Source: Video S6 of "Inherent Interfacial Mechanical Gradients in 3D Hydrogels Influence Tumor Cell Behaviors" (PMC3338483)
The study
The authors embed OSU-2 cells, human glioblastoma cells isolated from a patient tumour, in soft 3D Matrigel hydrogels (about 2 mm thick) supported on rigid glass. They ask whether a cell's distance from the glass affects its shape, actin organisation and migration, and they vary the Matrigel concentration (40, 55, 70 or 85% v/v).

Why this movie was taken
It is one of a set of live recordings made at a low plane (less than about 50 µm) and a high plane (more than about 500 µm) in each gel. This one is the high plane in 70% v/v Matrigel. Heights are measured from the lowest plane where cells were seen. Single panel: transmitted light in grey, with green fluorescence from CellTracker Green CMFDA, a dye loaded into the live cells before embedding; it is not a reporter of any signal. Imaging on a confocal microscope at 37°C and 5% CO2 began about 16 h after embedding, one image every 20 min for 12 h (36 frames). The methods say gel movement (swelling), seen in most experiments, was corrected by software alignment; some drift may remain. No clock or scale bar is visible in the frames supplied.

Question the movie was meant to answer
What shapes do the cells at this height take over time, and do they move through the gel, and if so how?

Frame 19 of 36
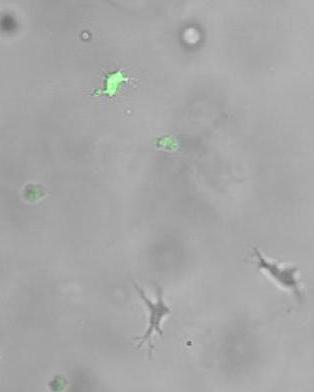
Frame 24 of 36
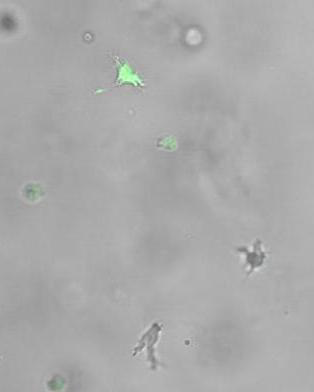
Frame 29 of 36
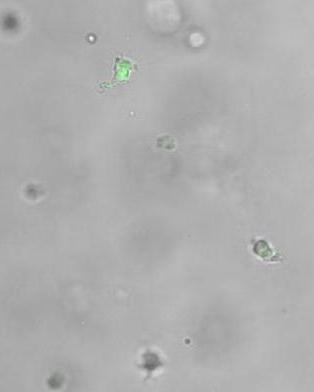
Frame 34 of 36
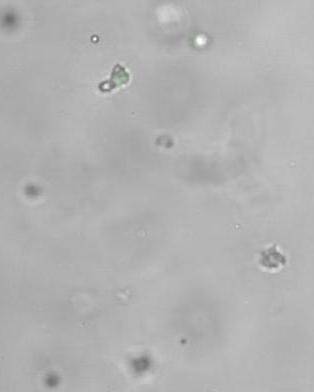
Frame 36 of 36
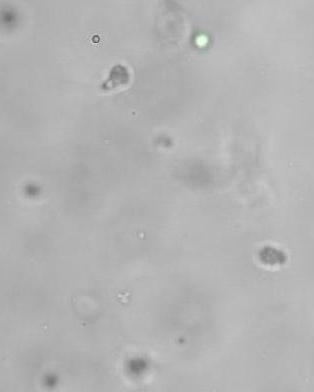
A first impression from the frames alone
A nearly severed rear knob is rebuilt into a thick process and swells before the cell backs toward it. Seen: the knob follows the body at first, then stays nearly in place while the link thins to a thread (frames 20 to 25). In frame 27 no link is resolved, yet by frame 28 a rough process joins knob and body, and in frames 30 to 34 the site becomes a clear lobe with little dye while the body shrinks toward it. Rear remnants are usually retracted or left behind; re-inflating one through a thread is less expected. Inference: an anchored rear could act as a stored alternative front, or pressure from body contraction could push fluid into the weakest point. The low dye could mean a bleb, a vacuole or a lobe outside the section. The knob looks smaller at a similar particle focus in frames 9 and 10, so focus alone is unlikely to make the lobe.

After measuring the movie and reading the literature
Cell draws back toward its swollen tail end
One brain tumour cell in soft gel moved away until only a hair-thin strand led back to its tail, then a lobe appeared at the tail and the two drew together again, which looks like an ordinary reversal or rounding seen through a drifting focus.

The boldest claim kept is narrow: in 1 of 3 motile cells of this movie, a trailing knob stopped, the link to it thinned to the detection limit, and a wider lobe later appeared there as knob and body drew together. Whether the link broke, whether the knob was adherent, and whether cell contents flowed back through the link could not be tested. A size comparison at exactly matched focus also failed, because the two focus markers disagree.

A glioblastoma cell high in 70% Matrigel first drags a small knob. From about frame 18 the knob stops while the body goes on up and right. Corrected for uneven gel drift, the knob moved about 2 px between frames 17 and 27 and the body about 23 px. Their separation doubled from 17 to 35 px. The link became marginal in frames 24-26 and sat at the blank-gel limit in frame 27. In frames 28-29 a rough process spans the gap, and from frame 30 a round lobe sits at the old site, 10-13 px wide against 6-7.5 px earlier. By frame 36 the separation is 16 px. Both ends moved, and how much each moved depends on the drift reference.

Several measurements count against the stronger reading. Focus drifts away and returns, turning at frames 25-29, when the link vanishes and the lobe appears. Fixed objects vary about two-fold in apparent area. Total area of knob plus body shows no simple transfer from one to the other. The lobe's lower dye ratio was already present before the lobe, while dye was fading everywhere, and colour is stored in patches wider than the knob.

The best explanation, about 60%, is a connected trailing end that stayed in place and enlarged as the cell reversed or contracted. Video S3, in another gel near the glass, has an analogue: a tail thins to a thread, its tip swells, and the body reverses about 70 px against a static particle. There, however, the tip first retracted and another cell crossed it. The other four movies gave no full match in the frames viewed.

The paper mentions process extension and retraction, and amoeboid-like movement in Video S6, but does not describe or plot this event. The nearest known result is an unretracted tail becoming the protruding end in FAK-depleted fibroblasts (PMC7463699); persistent rear protrusions also favour reversal on lanes (PMC11062138). What remains new is one example in soft 3D gel. Fast z-stacks with membrane and actin markers would decide.

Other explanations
(a) Focus change makes most of the lobe: about 23%. For: focus turn at frames 25-29 and about two-fold apparent area changes of fixed objects. Against: width rose from 6-7.5 to 10-13 px, with a crisp outline in 30-32; the shortened distance is not a focus effect.
(b) Pressure-driven bleb during general rounding: about 12%. For: round, clear lobe as the body rounds; lower knob/body dye ratio; the other motile cells also round late (initial sheets). Against: lasts at least 6 frames (about 2 h), long for an ordinary bleb (established knowledge). No membrane or actin marker to test it.
(c) Knob detached and the cell re-extended to it: about 5%. For: no clear link at frame 27. Against: a trace is at the limit in 24-27 and returns along the same line in one interval. Not excluded.

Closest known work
Nearest: PMC7463699 (opened at passages). Migrating FAK-depleted fibroblasts that cannot retract the tail halt the front and develop a protruding region at the site of the original trailing edge. Same: an unretracted tail becomes active again. Differs: 2D, FAK knockdown, elongation rather than rounding. What is left as new: one untreated tumour cell in soft 3D gel, with the link thinned to the resolution limit first.
PMC11062138 (opened at passages): review of cells on lanes; rear protrusions are common, oscillate with 10-60 min periods, and when long-lasting raise the chance of reversal. Differs: 1D lanes, no thread.
PMC9576788 (opened at passages): local swelling at front and shrinkage at rear set direction in confined cells; re-targeting SWELL1 reverses it. Differs: engineered reversal in channels.
PMC6863396 (search entry only): rear retraction in 3D matrix through membrane tension and caveolae; not refilling.
PMC5532600 (search entry only): dilation of the leading process in migrating neurons; opposite end.

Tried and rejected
Raw coordinates for motion: rejected because drift differs between references (frames 27-36: 7 px at the ring, 1 px at the static cell); interpolated drift leaves several px of uncertainty. Green loss as proof of a dye-poor lobe: weak, because dye falls everywhere and colour is blocky. Bleaching as the sole cause of the green loss: rejected, because bead green returns while cells fade. Texture mask for total area: rough only; frame 36 is strongly defocused. Matched-focus pair for frames 9-10 and 30-34: sought, not achieved, so the first reader's statement that focus is unlikely to make the lobe is not established.

